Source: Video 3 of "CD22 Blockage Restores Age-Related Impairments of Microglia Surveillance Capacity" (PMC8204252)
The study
The authors use two-photon microscopy to film microglia, the resident immune cells of the brain, mainly in freshly cut 300 µm brain slices from CX3CR1-GFP reporter mice. They measure the shape and movement of the cell processes, and test whether age and an antibody blocking the surface protein CD22 affect them.

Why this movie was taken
It introduces the imaging assay with a microglia the authors call homeostatic; no treatment is mentioned. White is GFP, which marks microglia in these mice. Left: the time-lapse. Right, labelled 'surveilled area over time': the cumulative area covered by GFP signal up to that time. The methods describe maximum projections of stacks about 60 µm deep, for slices usually from hippocampal CA1, more than 80 µm below the surface. The caption does not say whether this is a slice or a living animal, nor the age or region. The printed clock runs from 0 to 27 min over 10 frames, about 3 min apart if evenly spaced. Scale bar 20 µm.

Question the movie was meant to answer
What do the microglia's cell body and processes do over time, and how much of the surrounding tissue do they cover?

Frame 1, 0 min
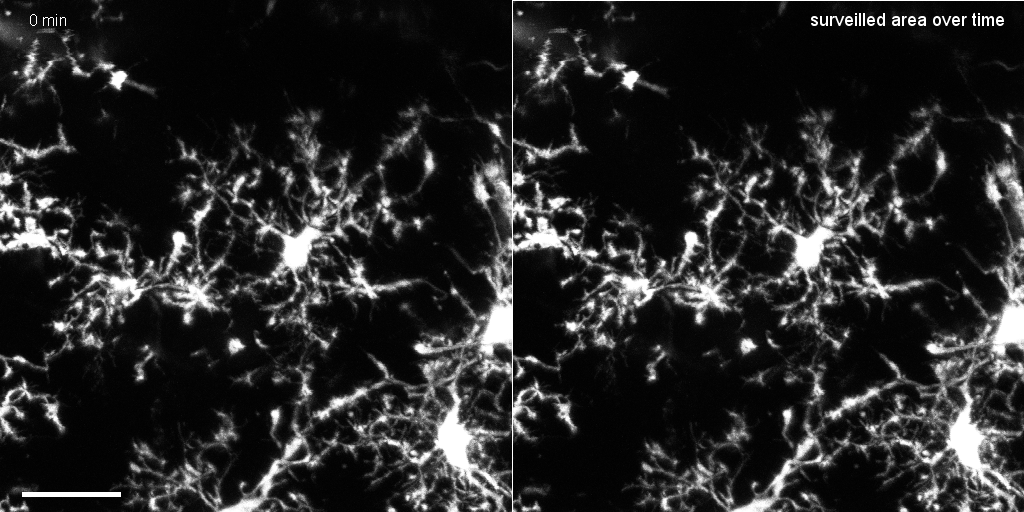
These are microglia, the brain's resident immune cells. Each holds a small cell body in place while branched processes sample the neurons, synapses, glia and vessels around it, none of which carry GFP, so the dark spaces are packed tissue rather than empty. In other work, actin-driven extension and retraction of processes and thin filopodia underlies this sampling. Microglial THIK-1 potassium channels support it, while P2Y12 receptors for ATP and ADP steer processes toward injury. The assay asks how much new tissue moving processes reach while the soma stays or moves.

At 0 min the central microglia is highly ramified. Several primary processes leave its compact soma, roughly 7 µm across, and split into fine, fringed branches spanning about 50 µm. That form fits a surveying cell rather than a rounded, amoeboid one, although shape alone does not establish homeostasis. Neighbouring microglia have their own arbors, and some meet or overlap in projection, possibly at different depths. One process to the side of the central cell ends in a bright bulb, which might be a tip exploring or engulfing something; a single frame cannot say. The cumulative map still matches the live view, so GFP-filled cells cover only part of the field at this baseline, with wide gaps left to survey.

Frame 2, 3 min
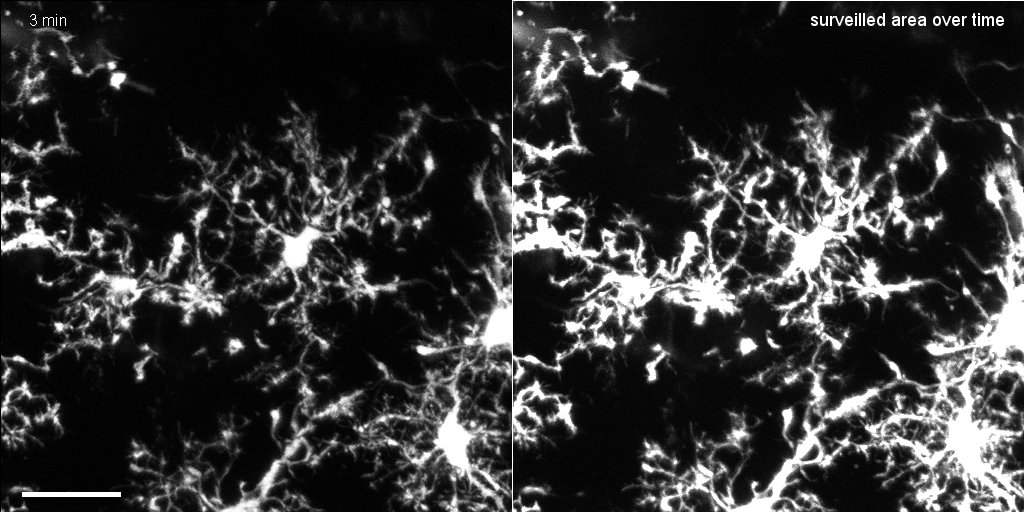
The central microglia holds its soma in place while its fine branches turn over, so within three minutes it samples new tissue without migrating. Extension and retraction occur together: a thin tip now reaches outward from the arbor on the side nearest the bulb-tipped process, while on the opposite side the fine, curved end of a long process has largely gone from the live view. The cumulative map still keeps that lost end, recording tissue already visited. The thicker primary branches barely shift, which fits a stable scaffold carrying a labile periphery, probably remodelled by local actin assembly and disassembly.

The bulb noted earlier is already less rounded and more drawn out, so it looks more like a changing process tip than a fixed structure, though engulfment cannot be excluded. Coverage grows mainly by filling around existing arbors, with wide gaps left; the map's overall brightening, probably from summing frames, exaggerates that gain.

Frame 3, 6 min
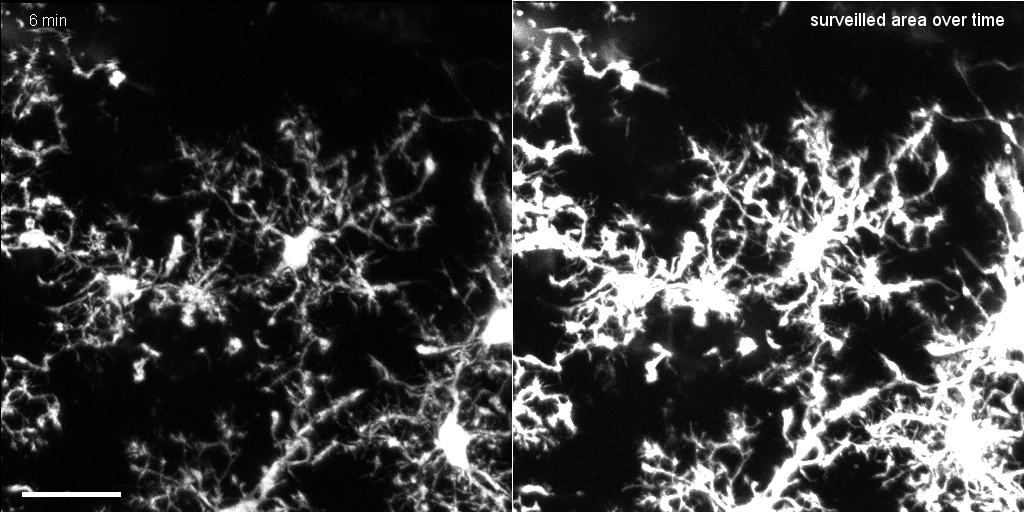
The central microglia keeps surveying from a fixed position: its soma and main branches stay put while the finest processes go on changing. On the side facing its right-hand neighbour, a thin, curved process that was only a faint fragment at 3 min now shows as a continuous arc, adding a strip of newly visited tissue. Short, hair-like projections also fringe the compact tuft between the central cell and its left-hand neighbour; a thick shaft joins that tuft to the neighbour's soma, so it probably belongs to that cell. The projections are probably actin-based filopodia, which in other work sample the space between larger branches, though motion through depth could also bring a tip into the projection.

The right-hand neighbour has added a small branched tip as well, so this remodelling is shared. No processes converge on a single point, which argues against a strong local injury response here. Much of the tissue around the arbors is still unvisited after six minutes. The central soma keeps its size in the live view, so its growth in the map is accumulated signal. The left-hand soma does change: its bright outline expands from about 10 to 16 µm² since 3 min, either because the cell rounds up or because more of it enters the imaged depth.

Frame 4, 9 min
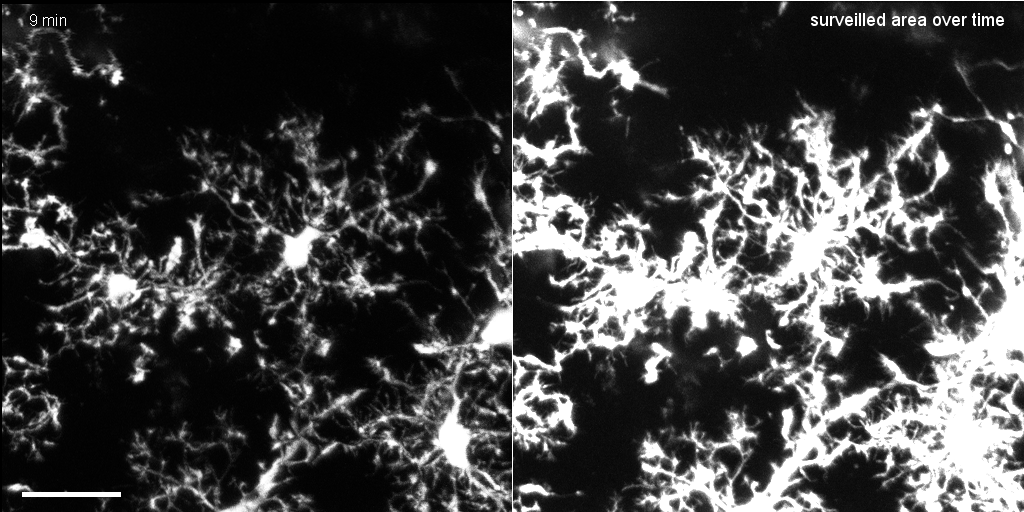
The microglia keep remodelling their fine branches, now reaching new tissue and revisiting old ground at the same time: roughly 60% of the tissue newly occupied since 6 min had not been covered before. The clearest advance is on the central cell's side facing its right-hand neighbour, where a thin process about 8 µm long now crosses tissue that was empty at 6 min. That is fast but plausible for actin-driven extension, although part of the process may have tilted into the stack.

Between the central cell and its left-hand neighbour, the upright process that carried a club-shaped tip at 6 min now ends in a fork and has a thicker shaft, as if cytoplasm had moved back along it. This reshapes ground already sampled and adds little area. The tuft has loosened into finer, separate branches, with a faint new projection on its lower edge.

The somata hold position, while the left-hand soma's bright outline grows further, to about 20 µm². The tissue below the tuft remains largely unvisited. Local turnover of actin in the tips would explain this pattern, though movement in depth could mimic some of it.

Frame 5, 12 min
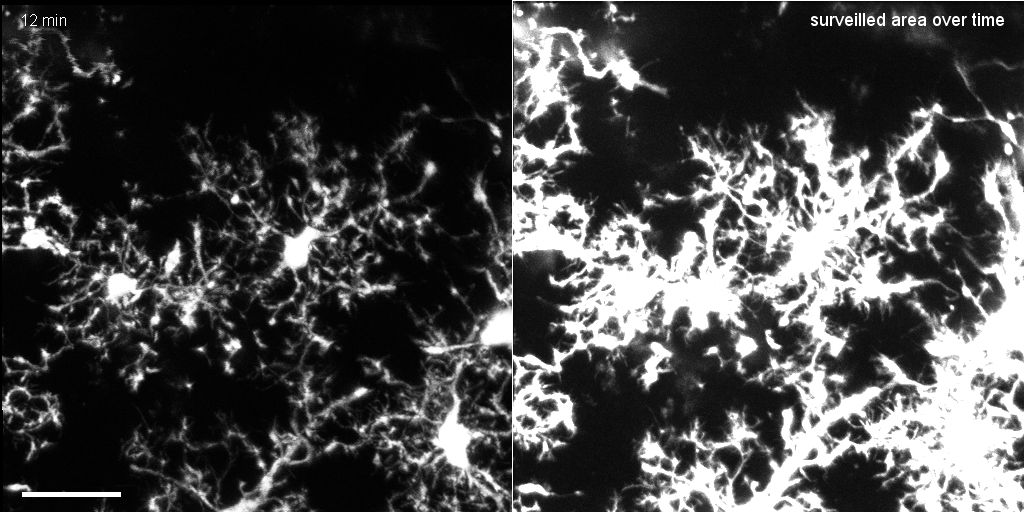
The microglia push processes into unvisited gaps while tips elsewhere shrink back. Below the tuft, a bright patch that was compact at 9 min has sent a blunt spur about 3.5 µm into the empty tissue, so this patch is probably the end of a dim process rather than debris. On the central cell's other side, the thin process that appeared at 9 min has gained about 4–5 µm and bends toward the right-hand neighbour's upright process, leaving a gap of a few micrometres. Over half of the tissue newly occupied in this interval had not been covered before. Local actin assembly at the tips would account for such steps, although shifts in depth could contribute.

Retraction runs alongside. The forked process between the central cell and its left-hand neighbour has become slimmer and lost its clear fork, and the blunt process beside it has narrowed to a point, which supports short-lived probing over stable outgrowth. A wedge of signal fills part of the gap beside the central soma, and a star-shaped tip sits at the end of fine branches from the central cell's lower shaft. The somata hold position, and the large gap below the tuft remains mostly unvisited.

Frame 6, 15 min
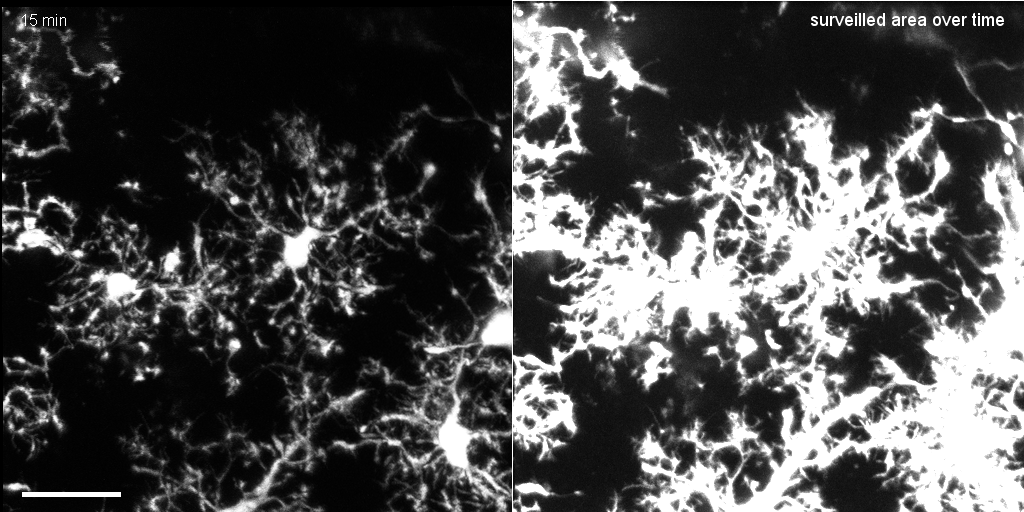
The microglia drive the probe farther into the gap below the tuft while other tips pull back, so surveillance continues as local exchange. The patch with a blunt spur at 12 min has become a rounded bulb from which a thin, curved stalk runs to a frilled end about 4 µm deeper into the gap. That is roughly 1.3 µm per minute, similar to the previous step and plausible for actin-driven extension, though tilting within the stack could add apparent length.

The star-shaped tip nearby has collapsed, leaving a thin filament that can be traced from the central cell's lower shaft almost to the probe's frilled end. The probe may therefore be connected to, or touched by, the central cell, although projection cannot separate a true link from an overlap and the bulb could equally hang from a process above it.

Two blunt tips, one on the central cell's arbor and one on the lower neighbour's, have become narrower or tapered, and a thin filament now leads from the upright process between the two cells. The somata hold position. About half of the newly occupied tissue is new to the map, yet most of the gap stays unvisited.

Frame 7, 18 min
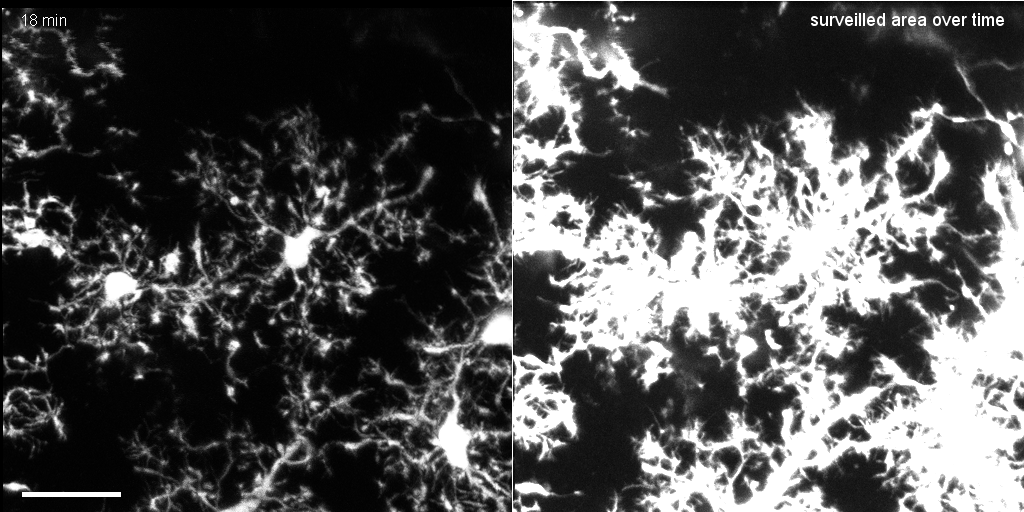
The microglia shift from extending the probe below the tuft to branching it, while nearby tips withdraw. The process that entered the gap keeps its curved stalk, now thicker, but its frilled end has split into a short side branch and a compact, brighter tip. The tip has advanced only about 1–1.5 µm, more slowly than before. The bulb at its base is smaller, so cytoplasm may have moved outward along the stalk, though movement in depth could redistribute the signal too.

Elsewhere, the fine filament on the upright process between the two cells has gone, and the bright body beside it has changed from smooth to spiky, probably by sprouting filopodia. On the far side of the central arbor, a rounded process end has become elongated and tapered, which argues against that swelling being a lasting engulfed cargo. Both somata stay put, and the map gains only a little around the forked probe because most movement falls on ground already sampled.

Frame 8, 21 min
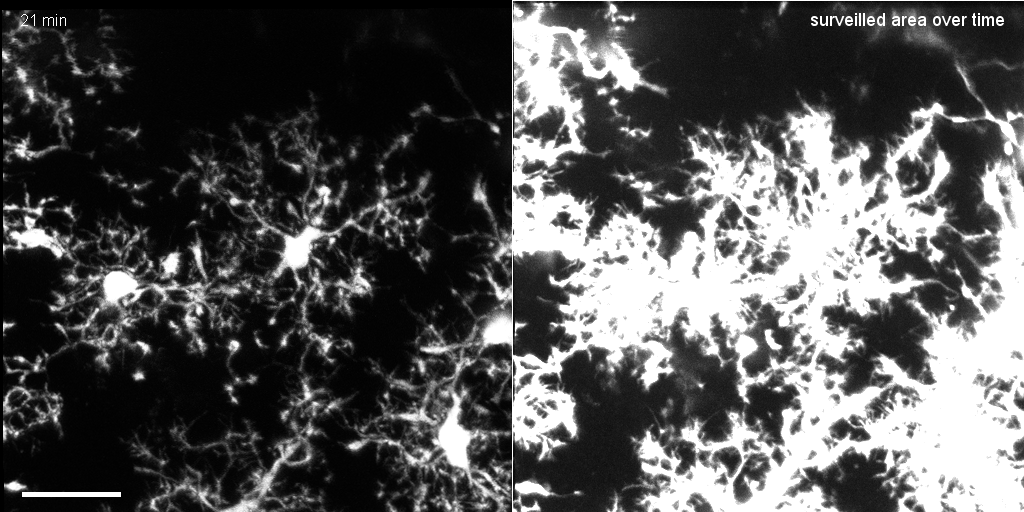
A process of the central microglia now reaches its right-hand neighbour. The thin branch it has been extending since 9 min continues as an unbroken shaft to the neighbour's upright process, although a meeting in projection does not prove contact. Its middle is brighter than its faint central-cell end, so the neighbour may also have grown toward it. In other work microglia keep largely separate territories, so a brief meeting of tips at the border would not be surprising.

The probe below the tuft keeps branching but hardly advances. Its side branch has lengthened by about 2 µm and ends in small knobs, while the lower tip gains only about 0.5 µm, so growth has shifted into the branch, probably by local actin assembly.

The neighbours across the large gap show the opposite behaviour. One blunt process has lost its frayed end, and another has shortened and gathered into a rounded club, as if cytoplasm collected during retraction. The shaft below the central soma, dim at 18 min, brightens again toward the lower arbor. The somata stay fixed, and about three-fifths of the newly occupied tissue had been covered before.

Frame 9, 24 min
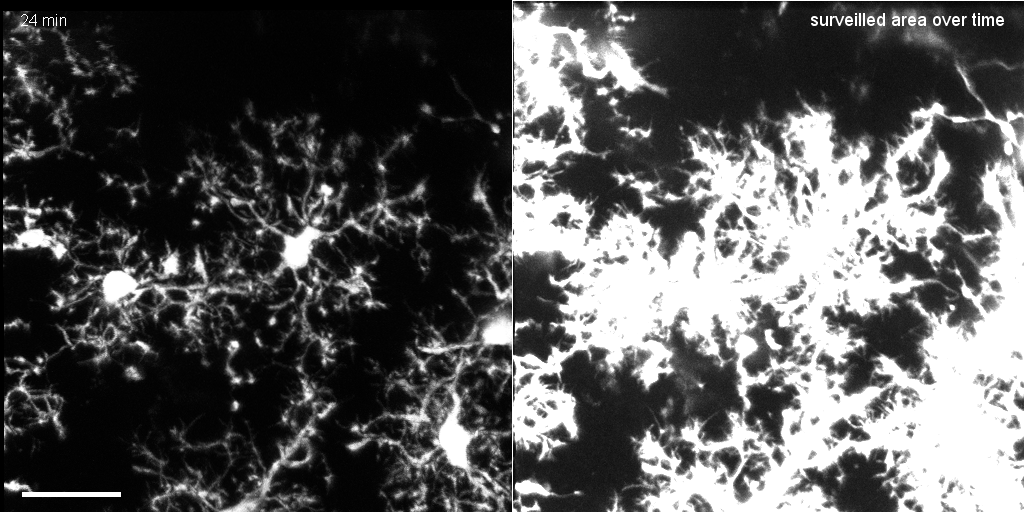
The microglia keep rearranging their tips, now mostly within tissue already sampled. The probe below the tuft stops branching: its side branch no longer lengthens and its stalk thickens, while the lower tip rounds up about 1.4 µm farther on and is joined only by a barely visible neck. Cytoplasm has probably gathered into both ends as the neck thinned, although a tilt in depth or a pinched-off fragment remains possible.

On its flank facing the right-hand neighbour, the central cell sends a spur roughly 4–5 µm into darker tissue. Higher on the same side, the process that met the neighbour's upright process at 21 min still bridges the gap, so the meeting lasts at least one further frame. The tuft's blunt clumps give way to fine, curved filaments, probably through actin remodelling, while the nearby upright process shortens and broadens at its base.

The shaft below the central soma again joins the lower arbor in projection, as it did early on, so this is a standing link that dims and refills rather than a first meeting. Somata stay fixed, and under half of the newly occupied tissue is new to the map.

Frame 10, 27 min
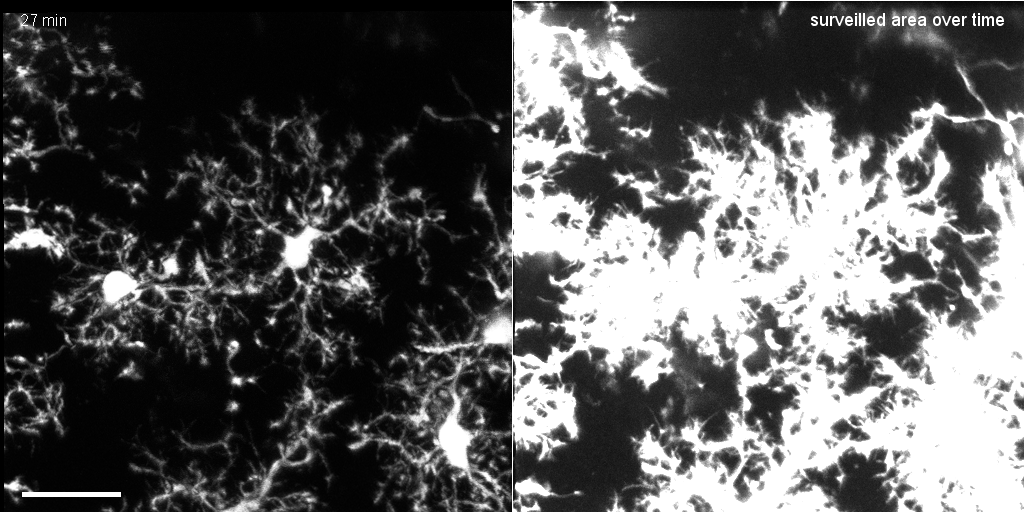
The microglia finish with somata in place and tips still changing. The central cell's bridge to its right-hand neighbour has broken: the near part remains, but its end now stops about 3 µm short of the neighbour's process, so the meeting lasted only minutes. The probe below the tuft has stopped advancing; its lower tip holds position but changes from round to spiky, and a hair-thin extension reaches past the side branch, probably as filopodia form on stalled ends. The lower tip's neck remains barely visible, so a pinched-off fragment is still not excluded.

Beside the left-hand soma, the hooked process still lies next to the bright body, whose thin projection now leans over and lengthens. The hook resembles a cup, but no cargo is visible. The tuft spreads into finer filaments without reaching lower, and the rounded patch to its left draws out into points.

Over 27 minutes, local tip turnover, probably actin-driven, roughly doubles the tissue covered by GFP-filled processes without migration or convergence on one site. About two-thirds of the latest gains revisit sampled tissue, yet large gaps remain; projection may overstate coverage within arbors.

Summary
Microglia keep a small soma in place and sample the tissue around it with moving processes. Main branches persist while short-lived tips turn over at a steady pace: about a fifth of the GFP-covered area is replaced every 3 min, with no slowing. Local actin assembly and disassembly probably drive this; in the study's cytochalasin B recording, which blocks actin assembly, the same turnover falls by nearly half. What declines is novelty. About 60% of newly occupied tissue is new at 9 min, half at 15 min and a third at 27 min, so revisiting overtakes exploration gradually from about 15 min. The probe below the tuft advances about 3.5 µm by 12 min and 4 µm more by 15 min, slows as it forks at 18 min, lengthens its side branch at 21 min and has stalled by 27 min. A process from the central cell appears at 9 min, meets the right-hand neighbour's process in projection at 21–24 min and has pulled back by 27 min. Extension and withdrawal run side by side, and no processes converge on one site, which argues against a strong local injury response.

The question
The movie answers this largely. The central soma moves by less than 1 µm while its processes change continually: compare 0, 6, 15 and 27 min. Together the microglia cover about 21% of the field at the start and have visited about 39% by 27 min. The exact values depend on the brightness cut-off, but an approximate doubling does not. Coverage gains shrink at every step yet have not stopped. The displayed map is a running sum of frames, so it brightens even where background accumulates and exaggerates coverage late on; projection also flattens depth and merges arbors. The same recording appears in another of the study's videos, labelled 80 µm deep. One untreated recording cannot test age or CD22, or establish that the cells are homeostatic.

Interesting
First, the left-hand soma's bright outline triples, from about 9 to 29 µm² by 21 min, and becomes round, while the central soma stays near 31 µm² and the soma at the right edge fades. The field also shifts by about 2 µm before alignment, so a drift or tilt in depth is the likelier cause, though real rounding is possible; in acute slices microglia do move and change shape over hours (PMC11208608). The tuft's clumps become fine filaments, but process width across the field hardly changes, so this thinning is local. A second, stable marker and full depth data would separate the causes.

Second, neighbouring microglia may meet briefly. The bridge on the right lasts only minutes, and a thin filament from the central cell nears the probe's tip at 15 min. The probe ends as swellings joined by thin necks, through cytoplasm gathering or a fragment pinching off. The shapes are fairly certain, contact and cause are not; two-colour labelling of adjacent cells and fast three-dimensional imaging would test them.

Third, the large region above the central cell stays almost unvisited throughout (about 0.2% covered), and part of the gap below the tuft stays under 10%. A vessel, dense cell bodies or avoidance between territories could exclude processes, or the cells sampling it may lie outside the stack. The gap is clear, its cause a guess; labelling vessels and nuclei and imaging deeper and longer would test it.

